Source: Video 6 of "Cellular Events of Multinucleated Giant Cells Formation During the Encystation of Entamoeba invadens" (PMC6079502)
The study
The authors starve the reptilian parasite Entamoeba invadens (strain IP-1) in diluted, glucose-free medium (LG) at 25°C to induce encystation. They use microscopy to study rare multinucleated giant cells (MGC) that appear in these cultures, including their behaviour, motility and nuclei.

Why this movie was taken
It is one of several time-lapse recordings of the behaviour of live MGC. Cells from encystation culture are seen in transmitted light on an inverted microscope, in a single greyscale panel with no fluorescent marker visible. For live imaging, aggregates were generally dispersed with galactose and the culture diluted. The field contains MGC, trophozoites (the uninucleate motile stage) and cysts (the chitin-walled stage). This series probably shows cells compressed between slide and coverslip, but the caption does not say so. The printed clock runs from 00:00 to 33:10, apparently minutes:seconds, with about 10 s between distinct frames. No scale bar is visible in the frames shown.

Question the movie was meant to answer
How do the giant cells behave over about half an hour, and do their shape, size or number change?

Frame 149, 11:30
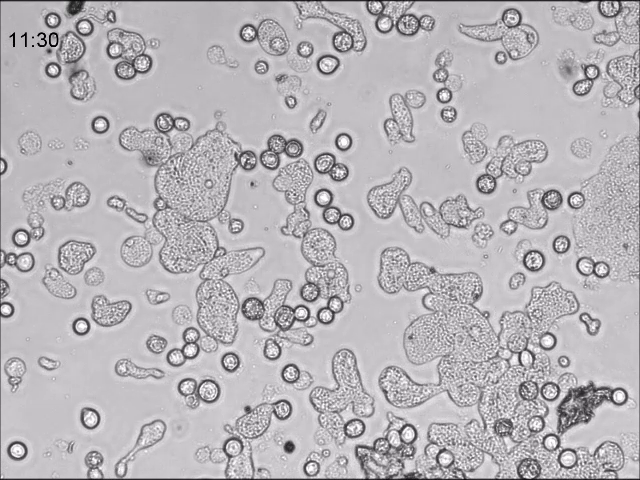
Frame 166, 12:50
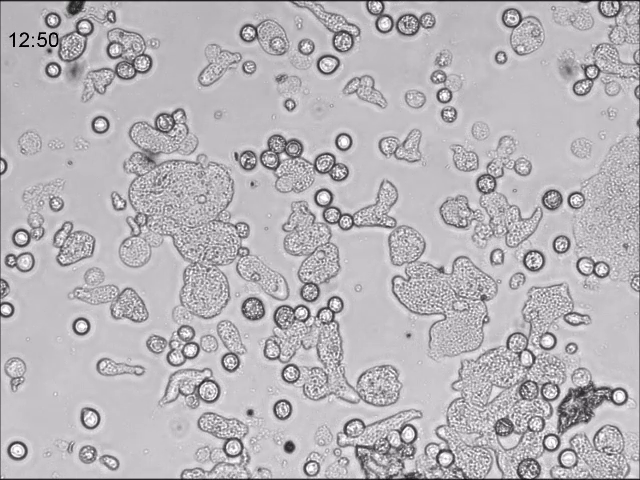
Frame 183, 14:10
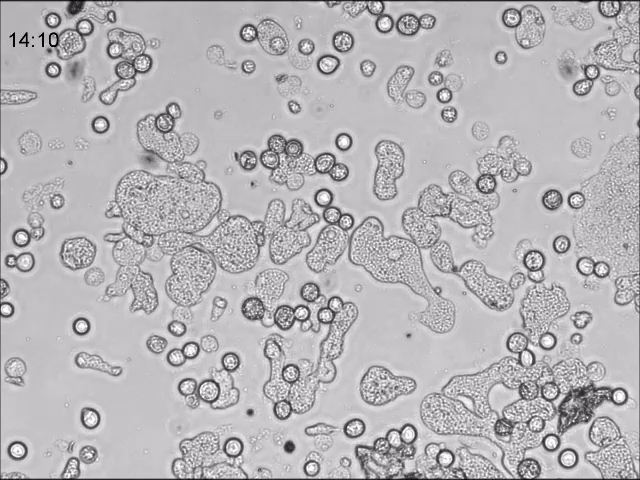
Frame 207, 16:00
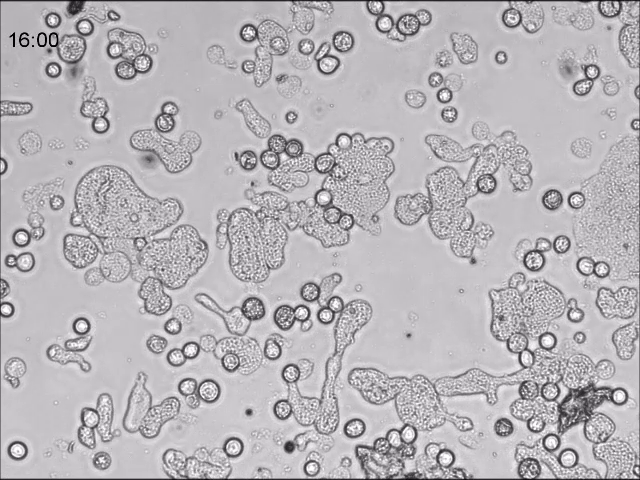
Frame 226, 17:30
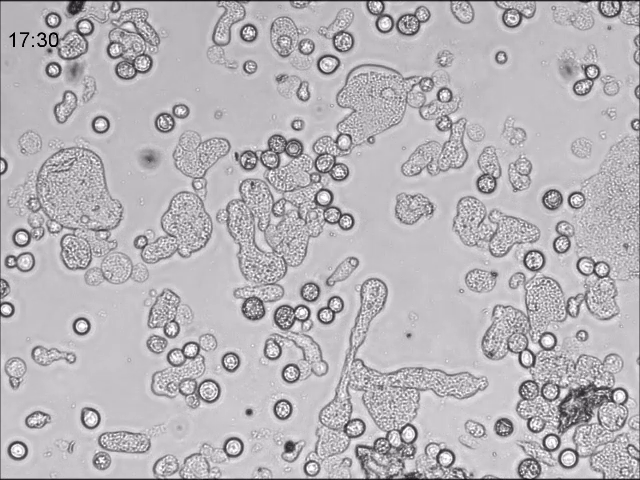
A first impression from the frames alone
Several long-held necks break when another amoeba arrives at or crosses the neck. The frames show a neighbour against or across each of these necks shortly before loss. This resembles reported 'midwife' help in dividing E. invadens (PMC6562445), but here the necks arise in stretched giants with no visible division. If real, helper behaviour would extend to fragmentation of giants. Counter-evidence exists: a club's stalk survived being overrun at 27:20-27:40, and other necks broke with no helper noted.

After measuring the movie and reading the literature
Passing amoebae at breaking giant-cell bridges
A neighbouring amoeba lay on or across 4 of 15 thin bridges between pieces of giant amoebae as they parted, but this is no more than chance visits would give in so crowded a field, 6 of 15 parted with nobody touching, and the paper already reports such helpers.

Two tests that the causal claim needs were not possible: the break rate with and without contact at matched neck width, and bias in the approach paths. A third, the chance visit rate, came out against an excess.

Compressed giant cells of Entamoeba invadens pull in several directions, draw out necks and tear into smaller pieces. The first reader noticed three necks breaking as another amoeba arrived, and all three events are real (3 of 3). At 11:00-11:30 a slender amoeba pushes between the lobes of a dumbbell and the small lobe is left separate. At 28:20-28:40 a cell lies on the neck of a second dumbbell and the halves are apart in the next image. At 29:20-30:00 a slender cell and then a broad flat one meet the long tether of the heart-shaped giant, and it is gone. The pieces stay apart, so this is not occlusion.

The cause is not shown. Of 15 losses that I found by eye, 4 had a visitor at the last step, 5 were crowded or unclear and 6 had nobody on the neck. At least 5 contacts broke nothing, two of them on necks that later broke with a visitor and one on the later heart tether's neighbour club stalk. In the first event the neck had thinned from 10.0 to 4.2 pixels before the visitor reached it, within the range at which unaided necks parted. Random empty lines near the same necks at the same times were newly covered by something in 22-23% of 20 s windows and 33-38% of 40 s windows, so 4 visited of 10 clear losses is unremarkable (P 0.15-0.57). The whole-field rate at 20 s would make it P 0.03-0.04, and pooling every contact gives smaller values, but neither matches the local crowding or the long-standing contacts. The rates are themselves probably too high, because the mask includes halos.

So traction is the likely main cause. A passing cell may finish some breaks, most plausibly the heart tether, but this is inference.

The idea is not new. The source paper says that trophozoites converge on dividing giants and probably sever the bridge, shows it in Fig 5B and captions two movies 'assisted cytofission'; Video_8 shows it. Fig 4A shows unaided tearing and Fig 3 the faster movement under confinement. A later review repeats the helper result. Work in Dictyostelium argues that helpers arrive by accident, compatible with the chance rate here. What remains is a small count in one movie.

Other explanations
(a) Pure coincidence for all named events (about 0.45). For: local chance rate (P 0.15-0.57 for 4 of 10), 6 unaided breaks at overlapping widths, pre-thinning, 5 survived contacts. Against: visitors lie in the gap at the moment of loss in events 1 and 3; whole-field rate at 20 s gives P 0.03-0.04.
(b) Recruited midwives attracted to the neck (about 0.1). For: the paper says trophozoites converged; Biron et al. 2001. Against: the count is not above local chance. Approach direction was not measured, and PMC6562445 found no chemotaxis in Dictyostelium.
(c) Occlusion or dropped frame: rejected, pieces stay apart in later frames.

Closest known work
PMC6079502 (opened; nearest): same organism, same giants, same helper claim. Left over: uncaptioned instances in S6, an aided/unaided count and a chance rate. PMC6562445 (opened at midwife passages): crossing cells in Dictyostelium division, explained by accidental contact plus cortical flow, not chemotaxis; its experiments are not on E. invadens, contrary to the first reader's wording. PMC10543420 (opened at relevant passages): review repeating the giant-cell result. Biron et al. 2001, Nature 410:430: not opened, known through these papers.

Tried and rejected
Required tests: (1) hazard of breakage with and without contact at matched width and stretch: not run, because frame-by-frame contact exposure could not be scored once the picture limit was reached. (2) Directional bias of approach: not run, too few events and no tracks. (3) Chance visit rate: run in a check, came out against an excess locally; a first try failed because hole filling covered the whole frame and was discarded. Positive control in a check: known lobes scored covered, a known empty point scored empty.
Width: a check failed through a seed bug and was discarded; a check failed for the small tethered blob (f211-222), is a lower bound for event 2 at f365-367 and for f280, and is inflated by overlap at f352. Circle fitting gave no reliable scale, so widths are in pixels. I first mistook the right-hand club for event 2; its knob stays on the cell.

